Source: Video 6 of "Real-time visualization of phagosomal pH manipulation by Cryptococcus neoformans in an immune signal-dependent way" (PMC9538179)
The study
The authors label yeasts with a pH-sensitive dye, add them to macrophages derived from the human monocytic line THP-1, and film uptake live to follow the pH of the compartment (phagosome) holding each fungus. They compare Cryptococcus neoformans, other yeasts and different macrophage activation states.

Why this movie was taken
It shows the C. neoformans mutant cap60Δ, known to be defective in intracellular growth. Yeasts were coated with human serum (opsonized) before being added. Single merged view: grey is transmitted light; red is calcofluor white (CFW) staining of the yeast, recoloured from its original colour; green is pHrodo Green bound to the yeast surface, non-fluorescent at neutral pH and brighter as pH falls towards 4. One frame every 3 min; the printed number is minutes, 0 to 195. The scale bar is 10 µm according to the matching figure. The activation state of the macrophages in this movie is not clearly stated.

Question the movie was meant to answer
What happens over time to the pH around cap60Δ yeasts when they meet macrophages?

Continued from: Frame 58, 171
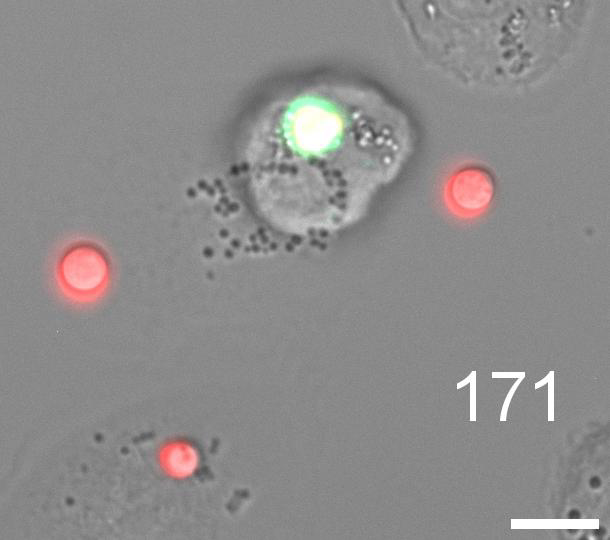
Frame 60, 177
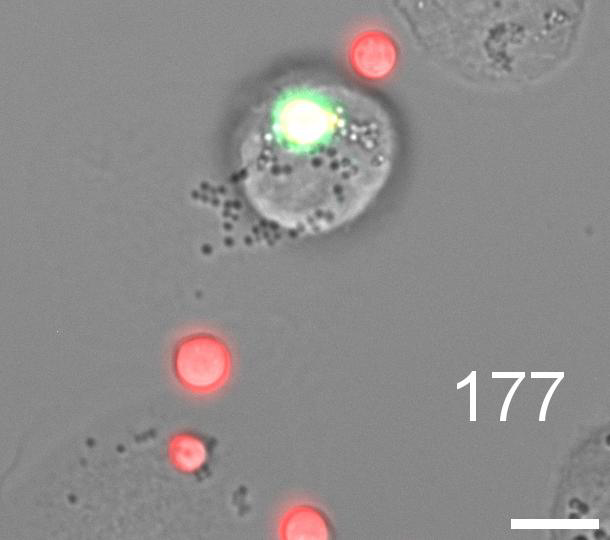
The macrophage that ate the budded yeast absorbs its new front into a compact oval, and its phagosome stays strongly acidic about 138 min after pHrodo appeared. By 174 min the cleft beside the probable nucleus has filled in, and by 177 min the leading rim has drawn back about 2 µm. This looks like cortical actomyosin tension smoothing out a protrusion that adhesions never anchored, so the front rebuilt by 171 min was short-lived. The CFW-rich, bud-like tip again points toward the bright granules, consistent with further rotation of the phagosome's contents.

What is probably the same nearby yeast slips past this macrophage, coming within about 2 µm at 174 min and ending near its rim facing the upper macrophage. No cup forms even as it passes, so proximity alone does not ensure capture; flow may carry it by before opsonin receptors can engage.

The yeast on the lower macrophage shifts about 1.3 µm toward its flanking granules, so its inward travel is not continuing. All uneaten yeasts remain pHrodo-negative.

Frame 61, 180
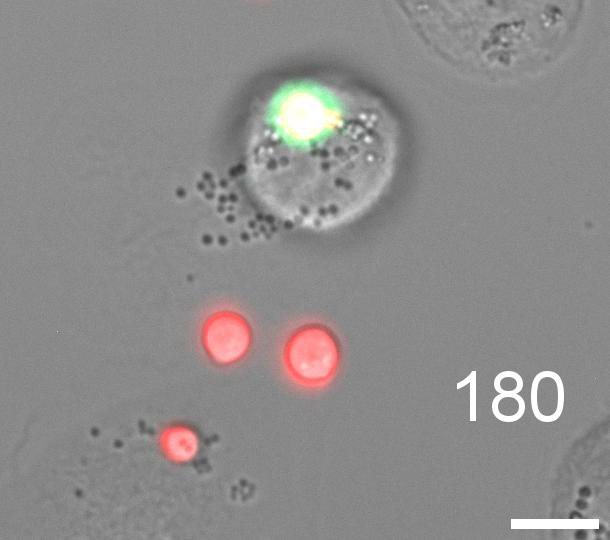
The macrophage that ate the budded yeast holds its compact shape, about 17 µm across, and its phagosome remains strongly acidic 141 min after pHrodo appeared. The phagosome's apparent shift of under 1 µm matches a similar small drift of surrounding structures, so it is probably not transport within the cell. The CFW-rich tip still points toward the bright granules, so the phagosome's turning has paused. Outlying granules rearrange and one sits farther out, again suggesting a thin skirt that stays attached while the thick body is rounded.

The yeast that had reached this macrophage's rim is gone without being captured, which again suggests that brief proximity is not enough for firm receptor engagement. Two yeasts now lie between the macrophages, having moved too far to be matched securely to earlier ones.

The yeast on the lower macrophage slides about 1 µm away from its flanking granules, reversing its last move: it is held loosely, not drawn steadily in. It and the free yeasts remain pHrodo-negative.

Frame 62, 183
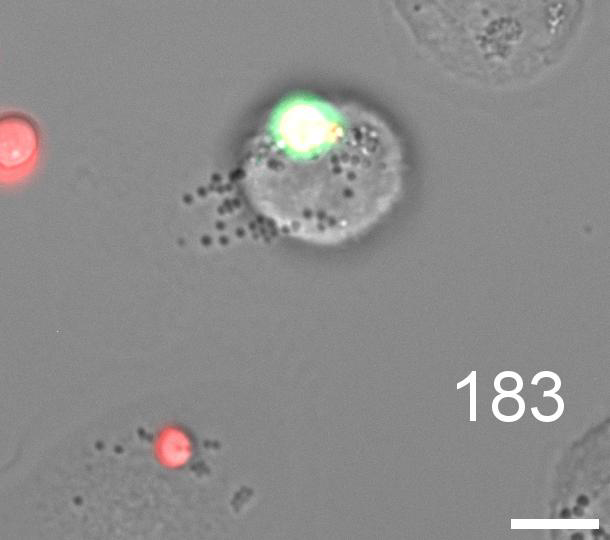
The macrophage that ate the budded yeast lets its body slump away from the phagosome side, while the phagosome remains strongly acidic 144 min after pHrodo appeared. Its far rim advances about 1.7 µm, roughly 0.5 µm of which is drift of the whole scene, and its width rises slightly to about 18 µm. On the phagosome side the rim draws in, so the phagosome now bulges at the margin with a notch beside it. Cortical tension probably pulls the membrane tightly over this stiff cargo. pHrodo does not dim, so expulsion into neutral medium is not indicated.

The CFW-rich tip still faces the granules, suggesting little further rotation. The outlying granules shift only locally, again consistent with an anchored skirt, although the most distant one is gone from its place and may have been drawn inward.

The pair of free yeasts drifts off uncaptured, and one yeast appears at the opposite side of the field. It and the yeast on the lower macrophage, which moves under 1 µm, remain pHrodo-negative.

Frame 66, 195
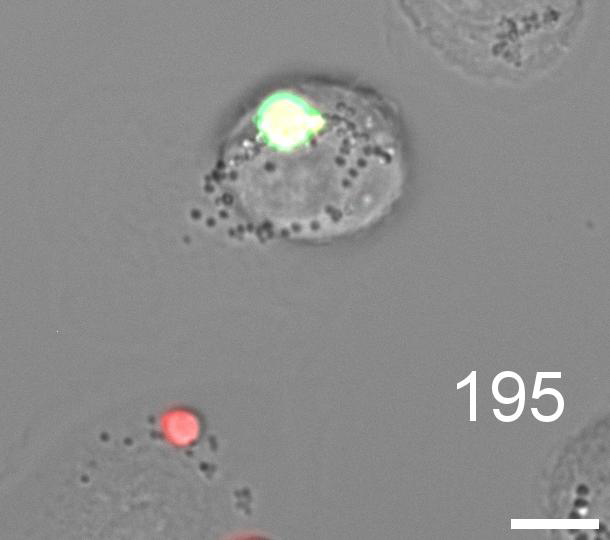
The macrophage that ate the budded yeast starts to spread again, and its phagosome is still strongly acidic at the end, 156 min after pHrodo appeared. Its body widens from about 18 to 20.5 µm, mostly after 189 min, and advances into the outlying granules. Fine projections mark the rim at 192 min, so renewed actin protrusion probably fills out the still-attached skirt. The phagosome shifts about 2 µm the same way, and cytoplasm now extends beyond it: the bulge at 183 min did not lead to expulsion. Its bud-like tip sharpens and still faces the granules; the halo narrows, probably through focus.

The yeast on the lower macrophage moves about 2.5 µm outward, partly with scene drift and nearby granules, again suggesting loose attachment. It and the passing free yeasts remain pHrodo-negative.

Across the movie, the one cap60Δ yeast clearly engulfed acidified within minutes and showed no detectable neutralisation. Saturation could hide modest pH changes, and one phagosome cannot establish how typical this is or whether the yeast died.

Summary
Macrophages bind serum-coated yeast, wrap it in actin-driven membrane and, as known from other work, acidify the sealed phagosome with V-ATPase. pHrodo on the yeast reports that acidification. At 0 min the visible cap60Δ yeasts are outside and pHrodo-negative. The granule-rich macrophage spreads its thick body, then probes with short-lived projections until about 24 min, when a protrusion reaches a budded yeast and builds what looks like a phagocytic cup. By 36 min the yeast lies within the cell body, still without detectable pHrodo. Signal appears at 39 min and is intense by 42 min, as the macrophage rounds up, probably by actomyosin contraction. The phagosome then stays strongly pHrodo-positive until 195 min, while its host repeatedly flattens, protrudes and rounds. A one-sided pHrodo haze beside it is clear from about 72 min and fades by 120 min; faint separate spots come and go elsewhere. The bud-like tip reappears in different directions, so the contents seem to turn. Another yeast stays with the lower macrophage throughout without detectable acidification. Free yeasts drift by uncaptured and pHrodo-negative.

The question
The pH around the one clearly engulfed cap60Δ yeast falls within about 3-6 min of apparent enclosure and remains low for the next 156 min. Yeasts outside macrophages, or apparently only attached, show no detectable acidification. The movie answers the question clearly for this phagosome, but only partly for cap60Δ in general. The key frames are 36 min (inside, dark), 39-42 min (switching on) and 42-195 min (sustained signal). Saturation hides modest pH changes, no exact pH can be read, and one event shows no typical behaviour. In other work, phagosomes holding another acapsular mutant given a thin artificial coat were more acidic than those holding encapsulated yeast, about pH 4.3-4.4 against 5.2 (PMC6200979), but pHrodo here cannot make that comparison. The study's companion C. neoformans example (Video 2) also switches on and stays bright, so this movie cannot attribute sustained acidification to losing CAP60, or show that the yeast died.

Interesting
The yeast beside the lower macrophage stays with that cell for 195 min, moving onto its granule-bearing periphery without detectable pHrodo. Binding may be stalled before engulfment, or a phagosome may have formed without acidifying; poor dye loading is also possible. Attachment is fairly certain, its cause is not. An outside-only antibody stain, then an acid wash to check the dye, would separate these.

Some pHrodo seems to leave the phagosome: a haze on its granule side at about 72-110 min, and a compact spot about 13 µm away at 138 min. Glare should be even all round, and similarly bright phagosomes in the companion Videos 2 and 5 show no such haze in the frames compared. Dye-bearing wall material may be passing into other acidic vesicles, with moderate confidence. The changing halo around the yeast is weaker evidence, because it widens when the cell rounds and probably defocuses. Unsaturated confocal imaging with lysosome and phagosome membrane markers would test this.

The bud-like tip changes direction repeatedly within the acidic phagosome, with moderate confidence. Loose contents or cytoskeletal forces turning the whole phagosome could explain this. Three-dimensional imaging with a phagosome membrane marker, plus microtubule or actin inhibitors, would distinguish them; longer filming would show whether the bud grows.

